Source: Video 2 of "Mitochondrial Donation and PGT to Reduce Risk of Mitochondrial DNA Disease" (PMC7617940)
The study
The authors offered pronuclear transfer or preimplantation genetic testing to women carrying pathogenic mitochondrial DNA variants. In pronuclear transfer, the nuclear genome of a patient's fertilized egg is moved to a fertilized donor egg whose own pronuclei have been removed (enucleated).

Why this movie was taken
It illustrates the replacement step of the micromanipulation, done 8-13 h after sperm injection. The egg is an enucleated human donor zygote inside its zona, which has a laser-drilled hole. An enucleation pipette handles karyoplasts, each a pronucleus with a little cytoplasm and egg membrane, after brief exposure to a fusion agent (HVJ envelope). Single panel, transmitted light; no fluorescent marker is described, and the purple tint is not explained. No clock or scale bar is visible in the two frames seen; frame interval and playback speed are not stated.

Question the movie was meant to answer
How are the karyoplasts handled with the pipette, where are they at each stage, and what happens to the egg during the manipulation?

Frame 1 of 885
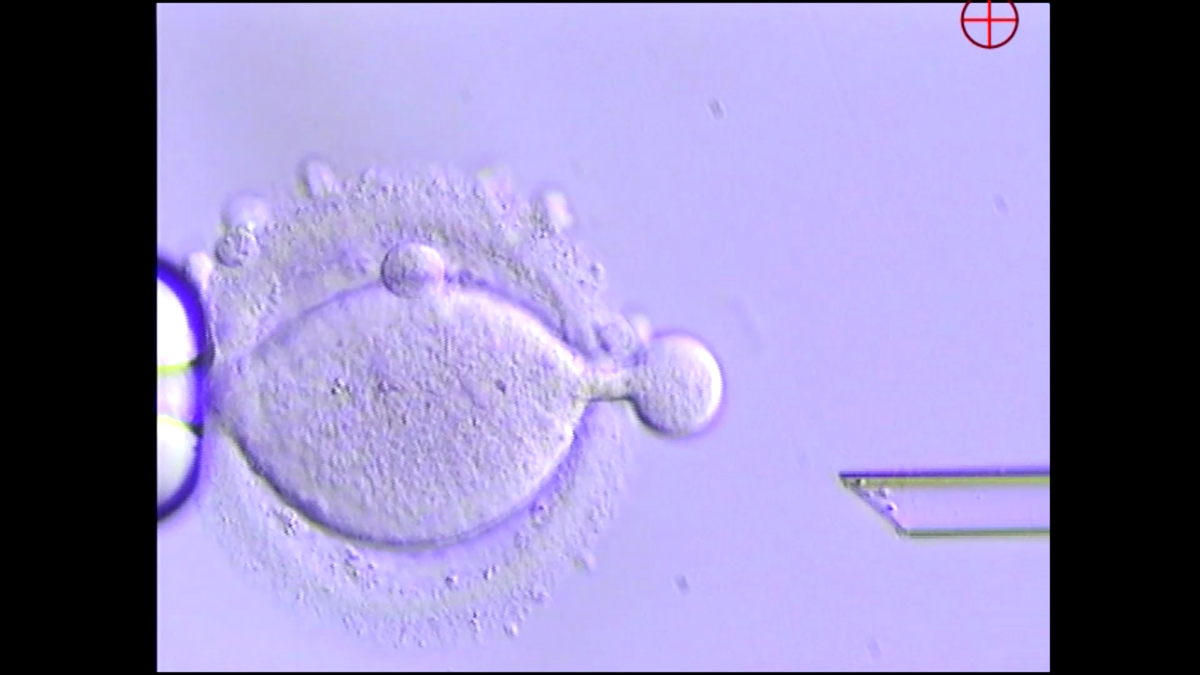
A human donor zygote, stripped of its own pronuclei, is about to receive another couple's nuclear genome. What remains is a cytoplast: cytoplasm carrying the donor's mitochondria, bounded by its plasma membrane inside the zona pellucida. Normally, the maternal and paternal pronuclei would move together before the first mitosis. Here they are to be replaced with karyoplasts, whose membranes, after exposure to HVJ envelope, should fuse with the egg's and release the pronuclei into donor cytoplasm. The movie shows whether karyoplasts can be delivered without rupturing the egg; keeping patient cytoplasm small matters because it carries mutant mtDNA.

The egg appears intact, with evenly granular cytoplasm and no distinct pronucleus, as expected after enucleation. It is drawn into a lemon shape between the holding pipette and the zona opening, where a narrow neck joins it to a rounded bulb outside. This is most likely cytoplasm left outside the hole by enucleation: in the authors' removal movie, each karyoplast leaves through the hole while drawing out a neck of egg that stays behind. A still-attached karyoplast is less likely, since the bulb shows no clear pronucleus. Such deformability suggests a softened cortex; in established protocols, drugs that depolymerize microtubules and actin let pronuclei be pinched off without piercing the membrane [PMC4359624], but none is stated here. A small sphere beside the egg is probably a polar body. The bevelled pipette holds only small granules, so no karyoplast is visibly loaded yet.

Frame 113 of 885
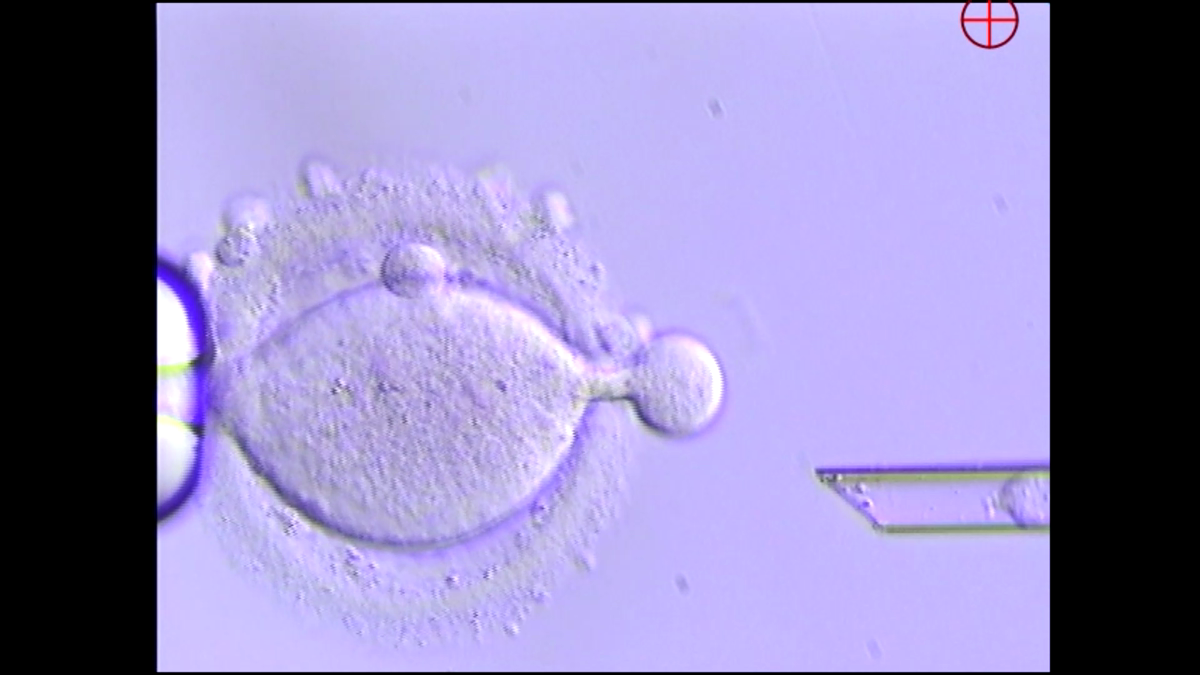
The patient's nuclear material now appears to be on its way: a rounded, membrane-bounded body, most likely a karyoplast, slides slowly down the pipette toward its tip. The pipette was therefore already loaded out of view, and its tip only looked empty at first. The body nearly fills the bore and keeps a smooth leading edge, so its membrane seems to have survived aspiration. It advances while the pipette stays almost still, so gentle fluid pressure is probably pushing it. Slow delivery limits shear on a membrane that must stay whole until it fuses. The small particles travelling ahead of it could be cytoplasmic fragments. Only its front is visible, so its pronucleus cannot yet be confirmed, nor can exposure to HVJ envelope be seen.

The egg has not visibly responded. The cytoplast, neck and outer bulb hold their shape, so no leakage or retraction is evident, and no contact or fusion has occurred.

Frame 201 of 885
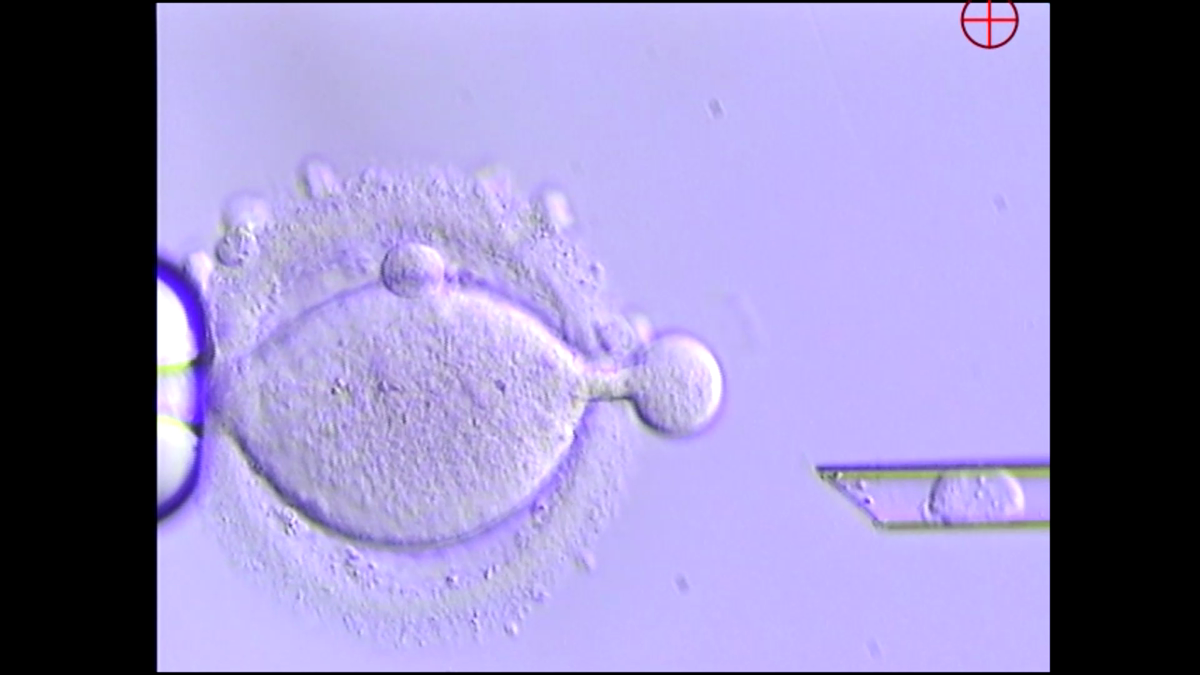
The karyoplast is now fully in view, and it supports the view that this is a pronucleus carried in a small membrane-bounded package. Several small round bodies lie inside it, probably nucleolar precursor bodies, the dense structures where nucleoli will later assemble, though cytoplasmic vesicles could look similar. Little granular cytoplasm surrounds them, which would limit carry-over of the patient's mitochondria. No separate nuclear envelope can be traced, so the identification remains probable.

The karyoplast moves steadily toward the tip and sits dome-shaped against the pipette wall without visibly rupturing, so its membrane is soft enough to conform to the bore. The small fragments at its leading edge travel with it, so they are probably blebs or adhering debris rather than freely drifting particles. Only one karyoplast is visible; the second parental pronucleus may be farther back.

The donor cytoplast, its neck and bulb are unchanged, and there is still no contact or fusion.

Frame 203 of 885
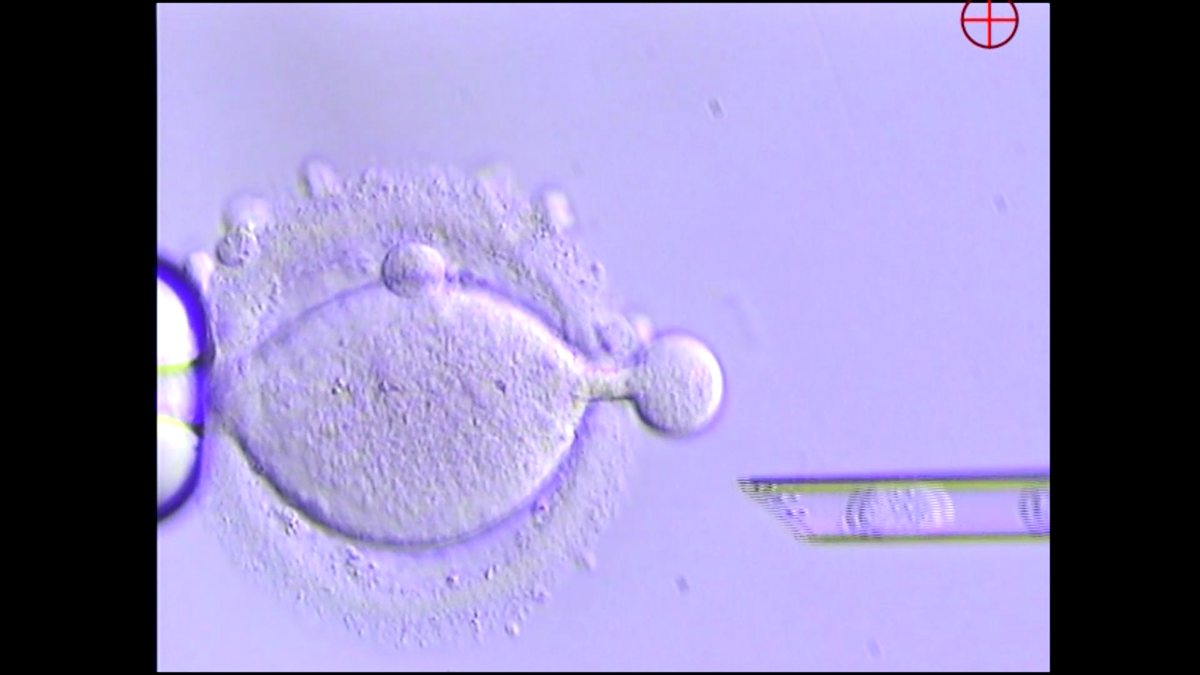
Both halves of the patient couple's genome now appear to be in the same pipette. As the pipette swings toward the egg, it brings into view the rounded front of a second body behind the first, probably the karyoplast with the other parental pronucleus, as the previous note suspected. The zygote needs both: one pronucleus alone would leave it haploid and, as mouse work shows, lacking the other parent's imprinted gene expression. Only the second body's edge is visible, so its contents are unconfirmed.

The first karyoplast keeps its distance from the tip, so it is now being carried by the pipette rather than pushed along it. It stays whole through this quick move, probably because the surrounding fluid travels with it and adds little shear. The stripes on its outline are video interlacing, not membrane damage.

The donor cytoplast, neck and bulb remain unchanged, and the pipette has not touched them.

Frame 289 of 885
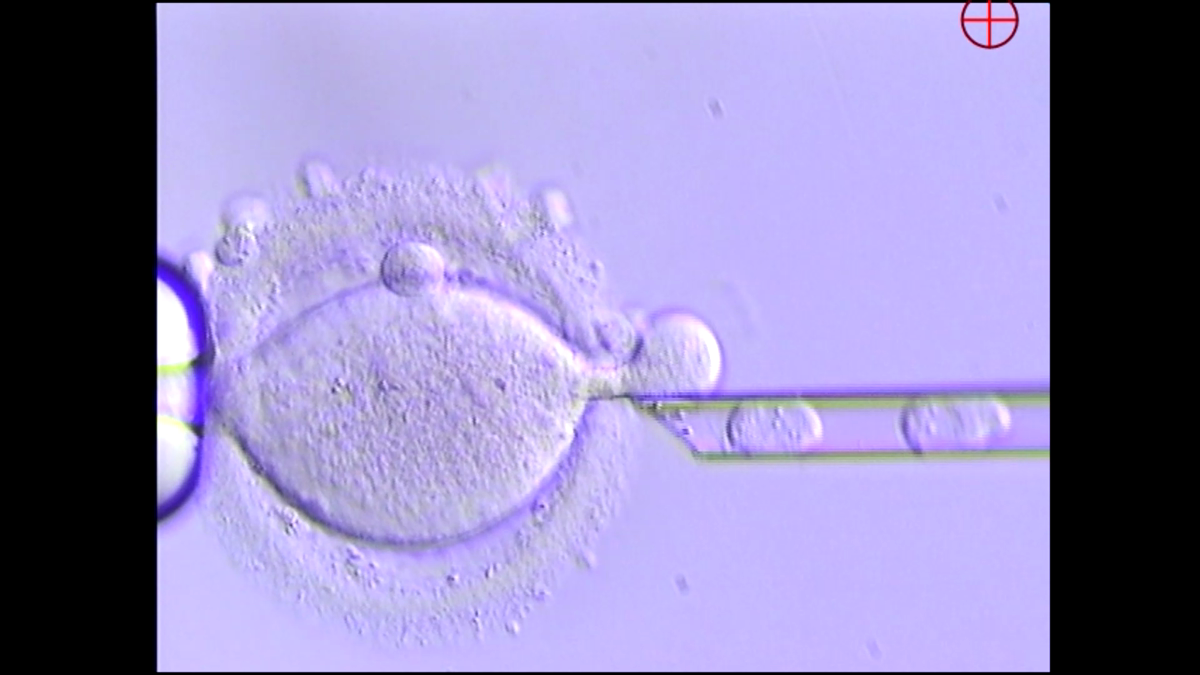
The second karyoplast is now wholly in view, which strengthens the case that both parental pronuclei are being delivered together. Like the first, it is membrane-bounded and contains several small round bodies, probably nucleolar precursors. It is longer, with an uneven rear lobe that could be cytoplasm carried with its pronucleus, though no nuclear envelope can be traced. A stretch of fluid separates the two. That keeps their membranes apart, which matters if they are coated with HVJ envelope, since contact could fuse them to each other.

Both karyoplasts are mainly carried by the pipette as it approaches in steps. They keep their spacing and show no visible damage, but together creep slightly toward the tip, by about a seventh of the first one's length, so a little forward pressure probably remains. The bevel now lies alongside the neck near the zona opening, and the herniated bulb is displaced by the shaft. The bulb shifts without bursting or detaching, consistent with a pliable, tethered membrane. The main cytoplast barely changes. The pipette is probably being lined up with the opening, but no entry or fusion is visible.

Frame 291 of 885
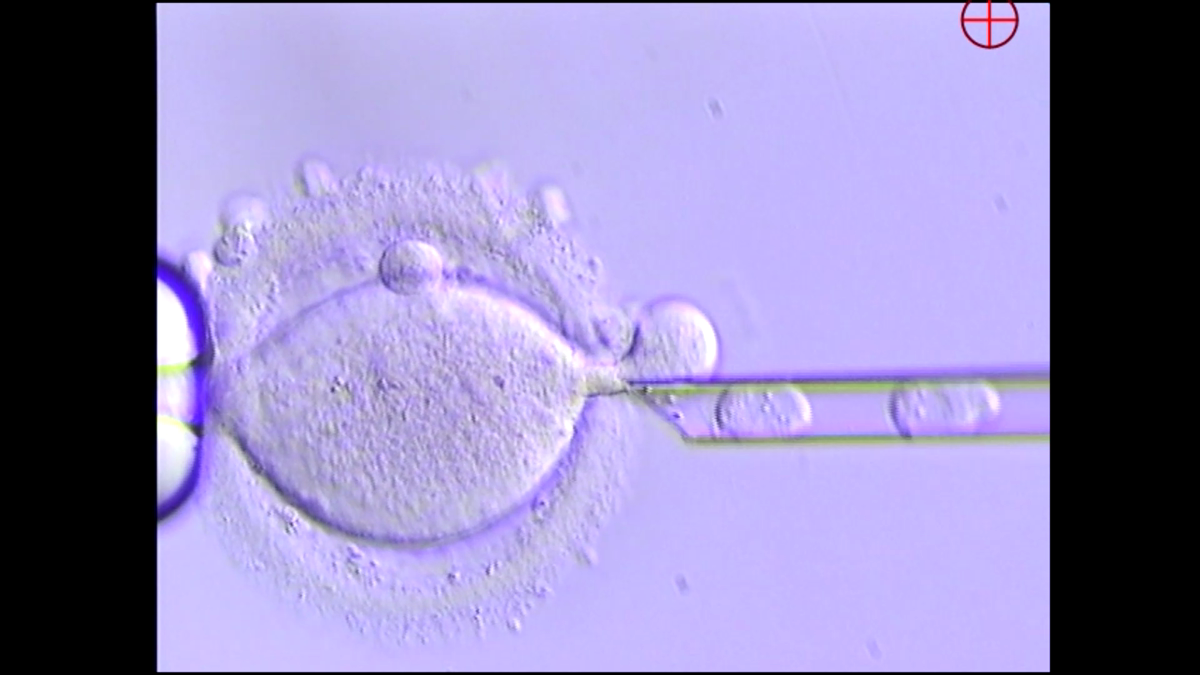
The herniated bulb is being moved aside by the pipette while it stays joined to the donor cytoplast. As the shaft shifts sideways and slightly inward, the bulb moves with it and keeps a smooth, rounded outline. That suggests real contact at the same depth, with the bulb pivoting on its flexible neck. Neither the bulb nor the neck visibly tears. The main cytoplast and probable polar body barely move, so little of this force reaches the egg; the zona and holding pipette probably help anchor it.

Both karyoplasts move with the pipette, holding their spacing and their distance from the tip, so this is a repositioning step and not expulsion. Their outlines and internal bodies are unchanged, with no sign that the move has damaged them. The bevel's point now sits close against the neck at the zona opening, probably being lined up for entry, but it has not visibly passed inside, and no karyoplast has met the egg membrane.

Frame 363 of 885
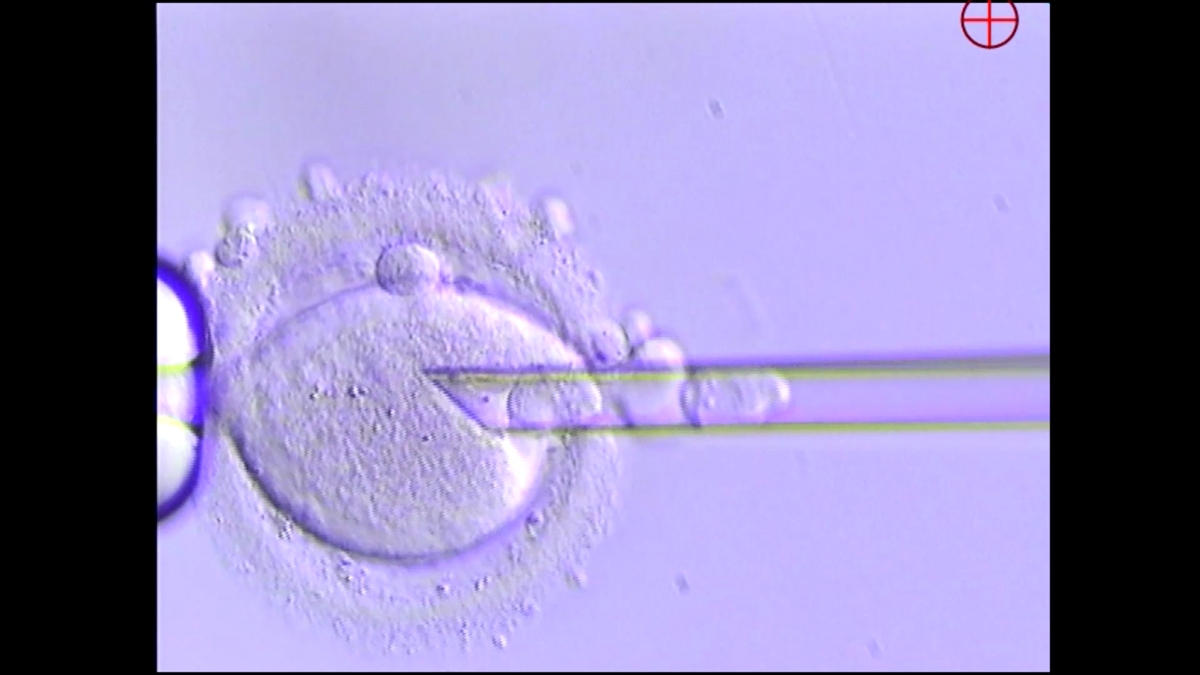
The donor zygote has now been entered at the zona opening, and its soft surface gives way as the pipette advances almost to the middle of the egg. The membrane most likely folds inward around the bevel without being pierced: the cytoplast shows a sharp-edged notch along it, and no granular cytoplasm visibly spills out. A continuous membrane ahead of the tip cannot be traced, however. Keeping it whole matters because HVJ envelope is meant to fuse karyoplast and egg membranes in contact, making puncture unnecessary.

The end of the cytoplast facing the opening loses its drawn-out point and becomes blunter, as the pipette displaces the neck. The herniated bulb is pressed against the shaft and partly overlaps it, but overlap is not the whole story. Its outline can be followed through the glass, and during the push it narrows to a little over half its original width while staying nearly as tall. Some of its cytoplasm has probably drained back through the neck into the egg, although squeezing by the shaft could also reshape it.

Both karyoplasts keep their spacing and travel with the pipette. The leading one is now inside the zona and the second still outside, with neither released nor visibly fusing.

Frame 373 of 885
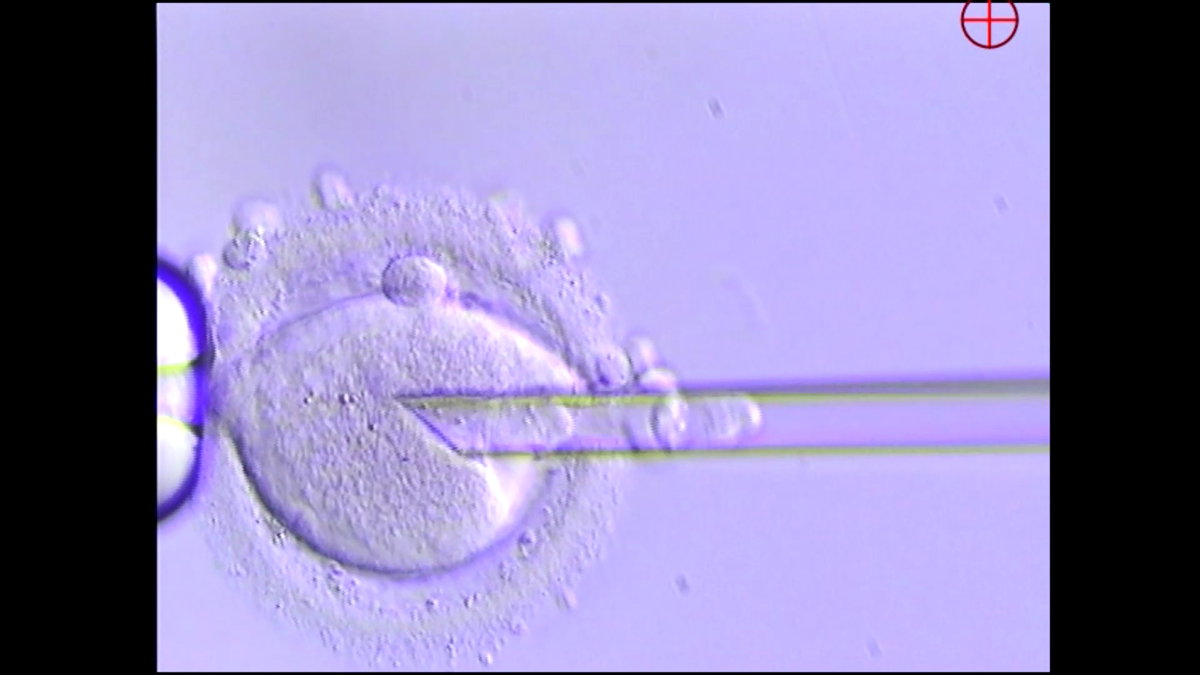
The donor cytoplast absorbs a deeper push and still holds together. As the pipette moves inward and sideways, the notch in the cytoplasm deepens with it, while granules ahead of the tip shift much less. The cytoplasm therefore seems to yield locally without streaming or visibly leaking, which fits an infolded membrane, although a small puncture cannot be excluded.

The zona, cytoplast and probable polar body also tilt together around the holding pipette. Some of the sideways force is now turning the whole egg, probably because the pipette bears on the edge of the zona opening, and the holding pipette acts as the pivot.

The herniated bulb now lies mostly across the shaft, where its outline can still be seen, so overlap hides more of it than before. That outline remains much narrower than the original bulb, so overlap and partial drainage into the egg probably both contribute to its smaller exposed part.

Both karyoplasts keep their distance from the tip and from each other, so they are still being carried inward; neither has been expelled or visibly fused.

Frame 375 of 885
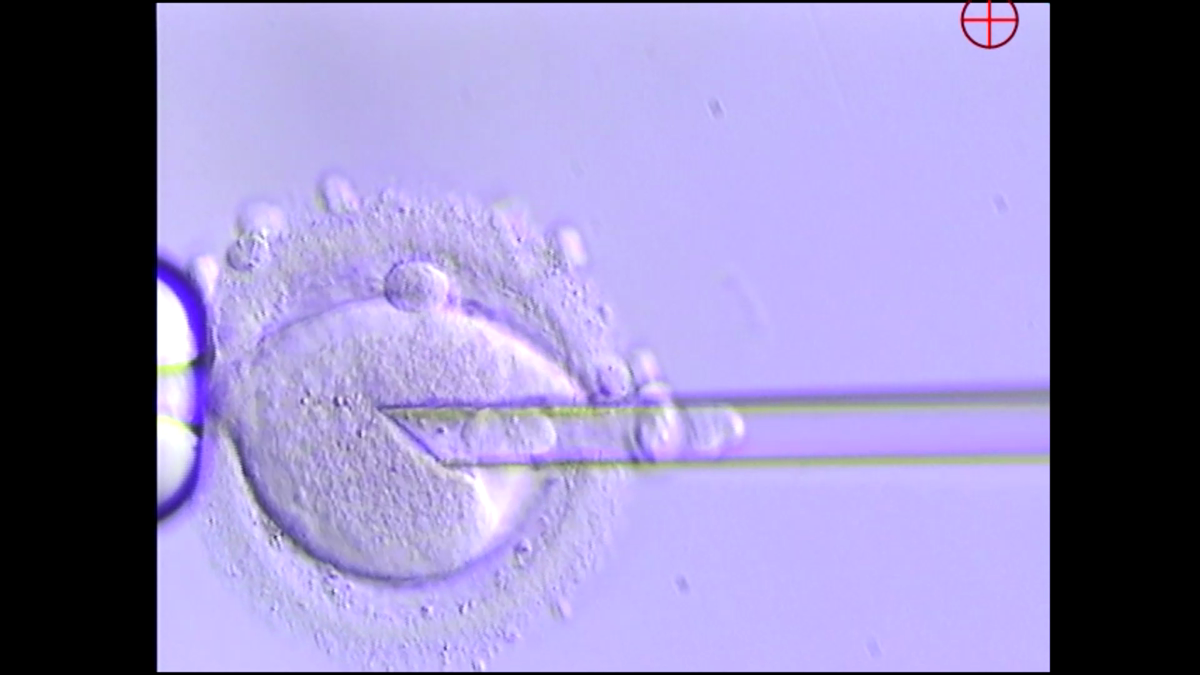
The donor cytoplast yields to another short push without visibly leaking, and its notch deepens as the bevel goes a little further in and to the side. The central granules shift far less than the tip, so the cytoplasm is being displaced locally and not stirred. This still fits an infolded membrane, though no intact membrane can be traced ahead of the bevel. The whole egg also tilts slightly further about the holding pipette: the zona near the opening moves most and the zona near the holder barely moves, so the sideways force is still passing through the zona.

The leading karyoplast now shows a clearer rounded outline well inside the zona, with its small fragments still ahead of it. Both karyoplasts advance by about as much as the tip, so neither is being expelled, and no fusion is visible. The second remains near the opening, where the herniated bulb appears to overlap it, making their boundaries hard to separate.

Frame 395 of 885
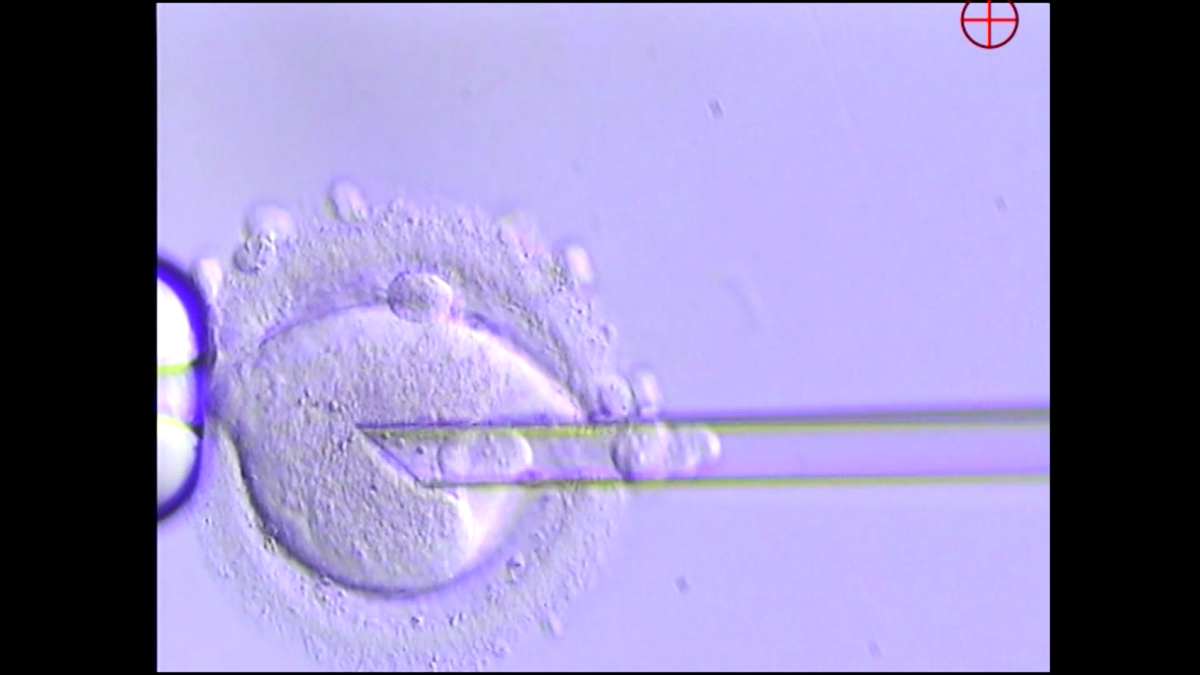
The donor cytoplast takes another inward and sideways push, again yielding without visible leakage. After a brief pause the bevel moves on, and the lobe of cytoplasm beside it is pressed back toward the holding pipette, widening the gap between that lobe and the zona near the opening. Granules ahead of the tip shift only slightly, so the tip closes on them. This fits a soft cortex folding around the bevel, although no membrane can be traced there. The zona, probable polar body and cytoplast turn further about the holder, so sideways load still reaches the whole egg.

Both karyoplasts move as far as the tip and keep their spacing, so neither is being expelled or visibly fusing. The second now shows a clearer rounded front at the zona opening and a narrower rear lobe outside. Some of the rounded outline earlier assigned to the overlapping bulb may therefore belong to this karyoplast; where the bulb's cytoplasm has gone remains uncertain.

